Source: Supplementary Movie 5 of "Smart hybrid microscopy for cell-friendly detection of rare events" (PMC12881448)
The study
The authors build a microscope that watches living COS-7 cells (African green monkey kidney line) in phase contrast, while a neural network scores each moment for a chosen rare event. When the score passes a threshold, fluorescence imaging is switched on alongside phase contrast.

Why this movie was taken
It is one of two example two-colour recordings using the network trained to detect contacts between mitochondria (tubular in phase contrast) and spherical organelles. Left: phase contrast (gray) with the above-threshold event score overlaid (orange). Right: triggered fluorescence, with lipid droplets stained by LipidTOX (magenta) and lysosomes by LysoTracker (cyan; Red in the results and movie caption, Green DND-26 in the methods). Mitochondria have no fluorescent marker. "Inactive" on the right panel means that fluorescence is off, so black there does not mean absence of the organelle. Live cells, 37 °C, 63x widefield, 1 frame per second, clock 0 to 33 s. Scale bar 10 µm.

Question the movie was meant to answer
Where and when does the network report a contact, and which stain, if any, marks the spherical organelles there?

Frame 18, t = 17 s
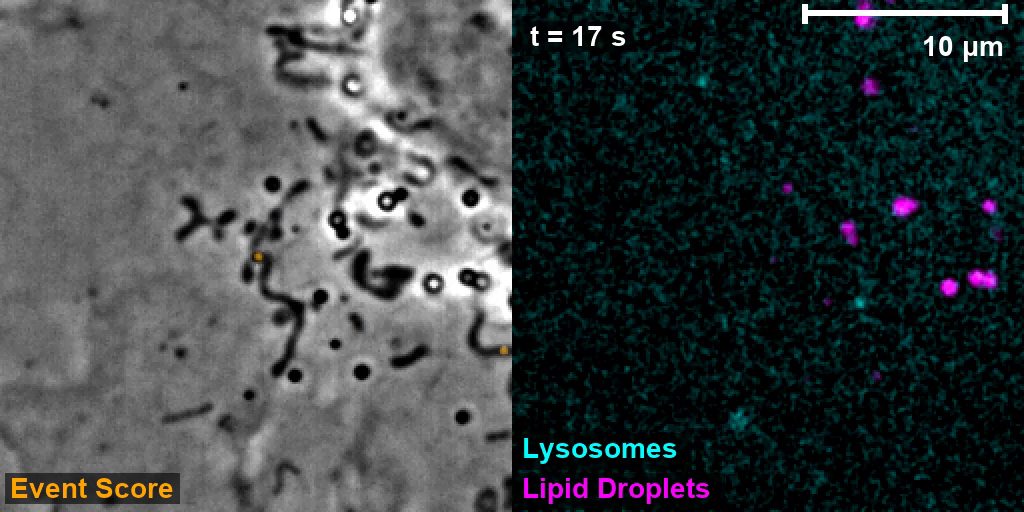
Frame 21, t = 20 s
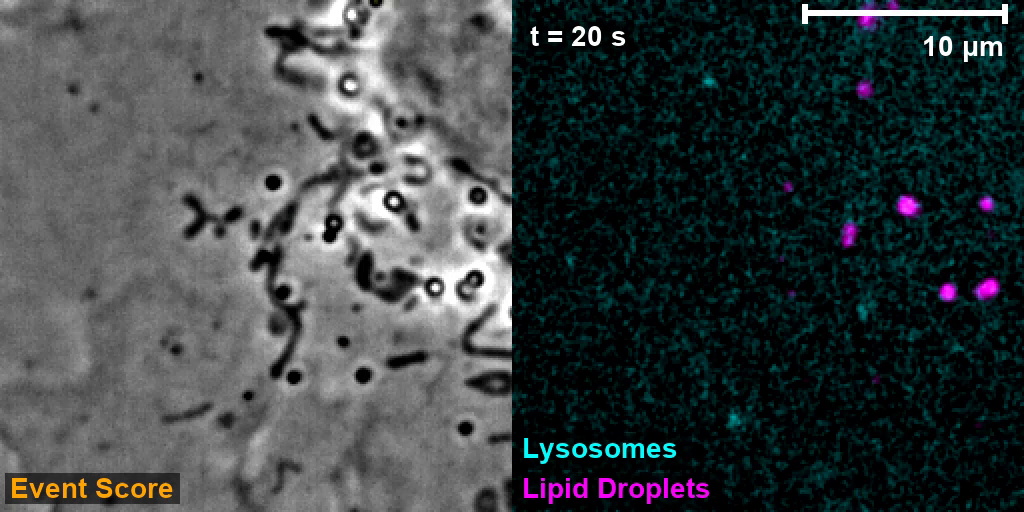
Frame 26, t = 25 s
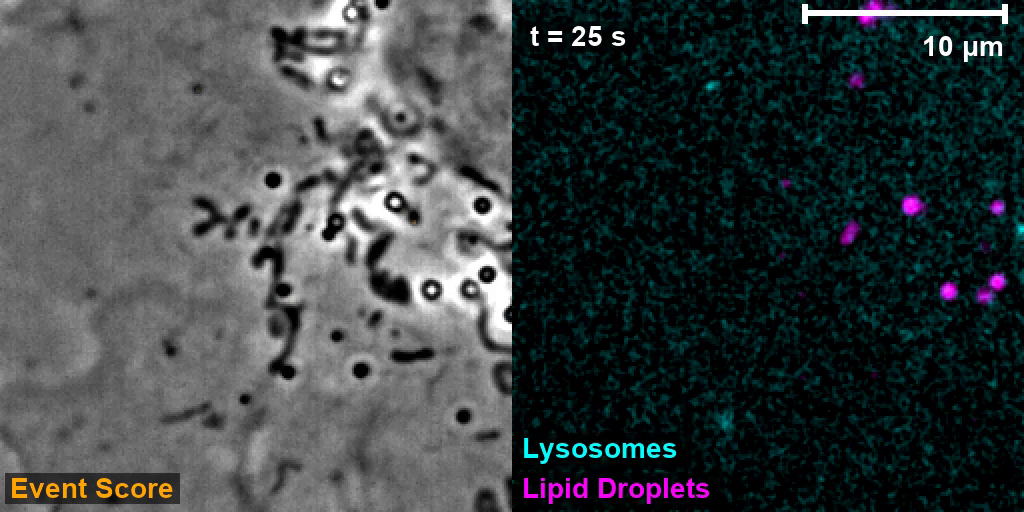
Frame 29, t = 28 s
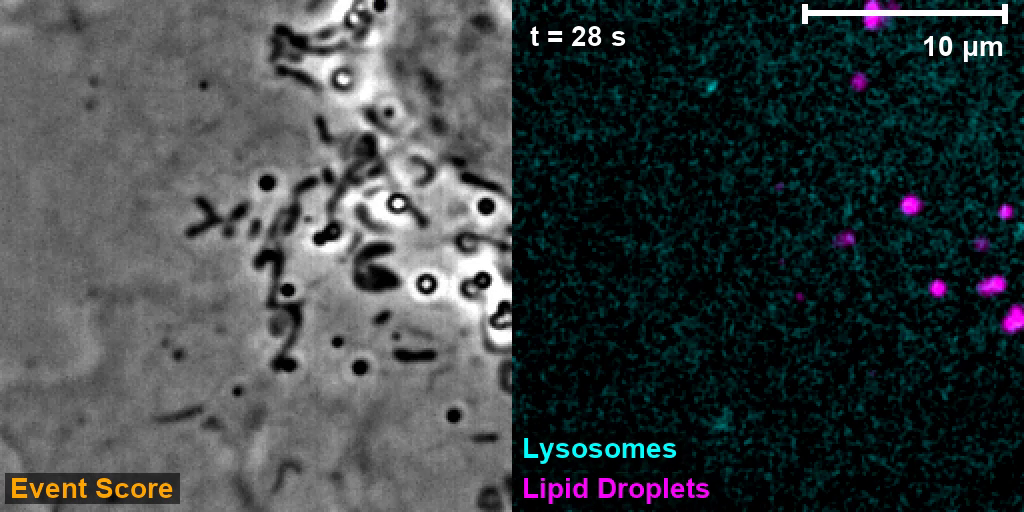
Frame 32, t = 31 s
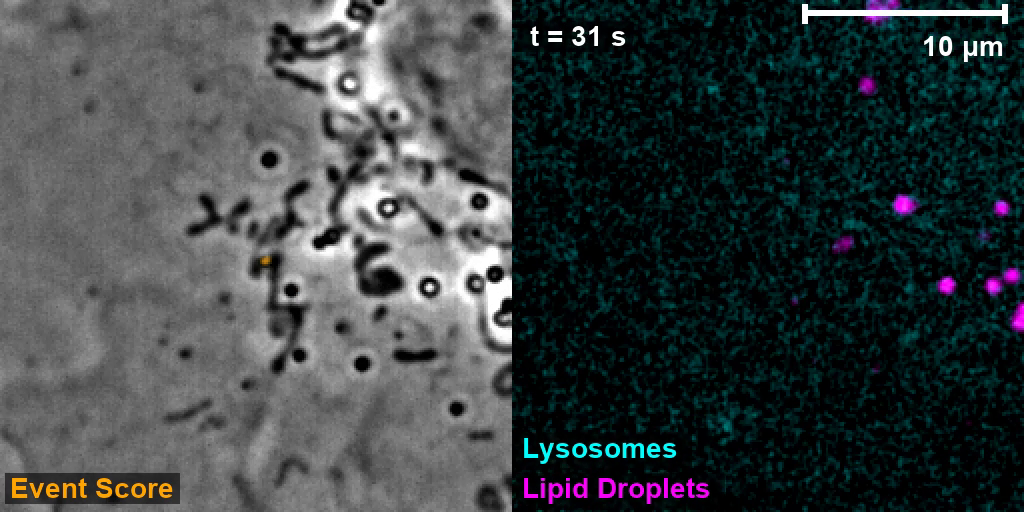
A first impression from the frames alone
The tubule kinks toward a droplet before they touch and keeps a spur and stepped shape afterwards. Seen: between 16 and 17 s the tubule throws a sharp corner toward the droplet while a gap remains. The droplet then arrives slightly above the corner, and a side spur plus an angular step in the tubule persist to 33 s. Inference: force at a distance suggests a shared microtubule, a motor pulling a branch from the mitochondrion, or an unseen ER strand linking both. The persistent spur argues against a purely elastic deformation that relaxes fully. Coincidence remains possible.

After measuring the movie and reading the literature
Mitochondrion kinks near an incoming droplet, third body between
In one event, a mitochondrial tubule sharpened into a corner just before a moving fat droplet reached it, but a small unstained body lay between the two and may be what the first reader saw as a spur.

The first reader saw a mitochondrial tubule bend sharply toward an approaching lipid droplet while a gap remained, then keep a spur and a stepped outline. In this one event the corner is real. The flank at one height jumped 0.66 µm between 16 and 17 s, against about 0.09 µm step scatter, and motion began a second earlier. A droplet nearby stayed put. The excursion is more modest than that number: the corner reached only about 2 px beyond the tubule's earlier rightmost edge, so much of the change is a smooth curve sharpening. A turning-angle measure failed to register it.

The reader missed a third object. A small dark body, with no detectable LipidTOX or LysoTracker spot, sat between tubule and droplet path from the first frame. At 17 s the corner faces it across 0.25-0.4 µm, already darkened and near the resolution limit. At 18 s dark material bridges droplet and corner. From 19 s the body is gone and a spur lies there. The spur may be that body. Against this, it is paler than the body was and shrinks within a second, so the body may instead have been carried away or left focus.

The stepped outline has a separate history. It forms at about 21-24 s, after the droplet slid past the corner and lodged against the upper arm. It survives a frame in which the droplet is separate (frame 32). That shows slow relaxation at most; the spur is often a 0-5 px projection.

Cause is untested: no microtubule, ER or mitochondrial label, no perturbation. The tubule moved while the droplet was still about 1.6 µm away, which allows a pull at a distance. Yet the tubule had bulged nearly as far at 1 s with no droplet near, then relaxed, and the vesicle behind it shifted as the corner appeared. A reach before contact was found in 1 of 2 approaches with a starting gap, and in none of five other movies; Movie 4 made a corner and branch without a droplet there. Droplet-free kinks were not counted.

Supplementary Fig. 5c prints these seconds but scores another contact and does not mark the kink; training contacts were themselves chosen by mitochondrial deformation. Side tubules pulled by KIF5B at ER contacts in COS-7 cells are known, as is bending by the cytoskeleton. What remains is one suggestive, probably ordinary event with an overlooked third body.

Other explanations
1. Force at a distance between droplet and mitochondrion through a shared microtubule or ER strand (first reader). For: the tubule moves before contact while the droplet approaches at about 0.8 µm/s. Against: n=1, absent in the Movie 6 approach, the nearest object facing the corner is the small body, and no filament shows in the averaged gap of frames 1-16 (about 146; a microtubule or ER strand might not show in phase contrast anyway). About 15%.
2. Coincident spontaneous bending. For: in frame 2 the edge was already at 298-301 (y=304-308) with no droplet near, relaxing to 289-292 by frame 11; a corner and branch without a droplet there in Movie 4. Against: the sharp one-second step was not seen earlier in this tubule. About 25%.
3. Push or drag involving the grey vesicle, whose left edge moves right 13 px in frames 16-18. Its outline also shrinks, so this may be a shape change. About 12%.
4. Optical artefact. Halo, blur and 1 Hz sampling make the gap's size and order uncertain; the corner itself lasts 17 frames. Under 3% for the corner.
5. Plastic deformation. The step outlasts a one-frame droplet separation (frame 32), but 10-16 s shows only slow relaxation, and the droplet is usually beside it. Untested.

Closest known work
Nearest opened: PMC7478960 (passages). COS-7 mitochondria extend thin tubules from tip or side, driven by KIF5B, mostly at ER contacts (90%, n=51), with later fusion. Same: cell line, side-directed protrusion. Differs: no droplet or small-body target in the passages read. Left as new: one unlabelled event in which a corner appears beside an arriving droplet and a third body.
PMC10008531 (passages): microtubules transmit jitter to mitochondria; actin and vimentin increase bending. Differs: Xenopus melanocytes, no droplet arrivals.
PMC11318672 (passages): mitochondria hitchhike on moving ER tubules through REEP5-MFN1/2. Differs: not droplet-directed.
PMC12881448 (source, passages and figures): contacts selected by mitochondrial deformation; timing of kink not analysed.
Not opened, abstract openings only: PMC10998583 (force-driven thin tails and fission); PMC8812330 and PMC8315056 (droplet-mitochondria contacts).

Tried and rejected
Minimal-path turning angle of the tubule: did not register the visible kink (36 degrees in frame 18 against 39 in frame 17). I treat it as failing its positive control, since paths cut across the vesicle and droplet, but it does not support the kink. Integrated darkness of body versus spur: contaminated by droplet, corner and halos; its fall runs against simple docking. Fluorescence 99th-percentile backgrounds landed on text labels and were not used. Drift: rejected from a stationary droplet; registration is near 0 except 1.8-2.0 px in y at frames 18, 33, 34, which cannot give a rightward step. Kink rate on tubules without droplets was not counted systematically, so the first reader's refutation test remains open. Fluorescence cannot time the touch, as mitochondria are unstained.

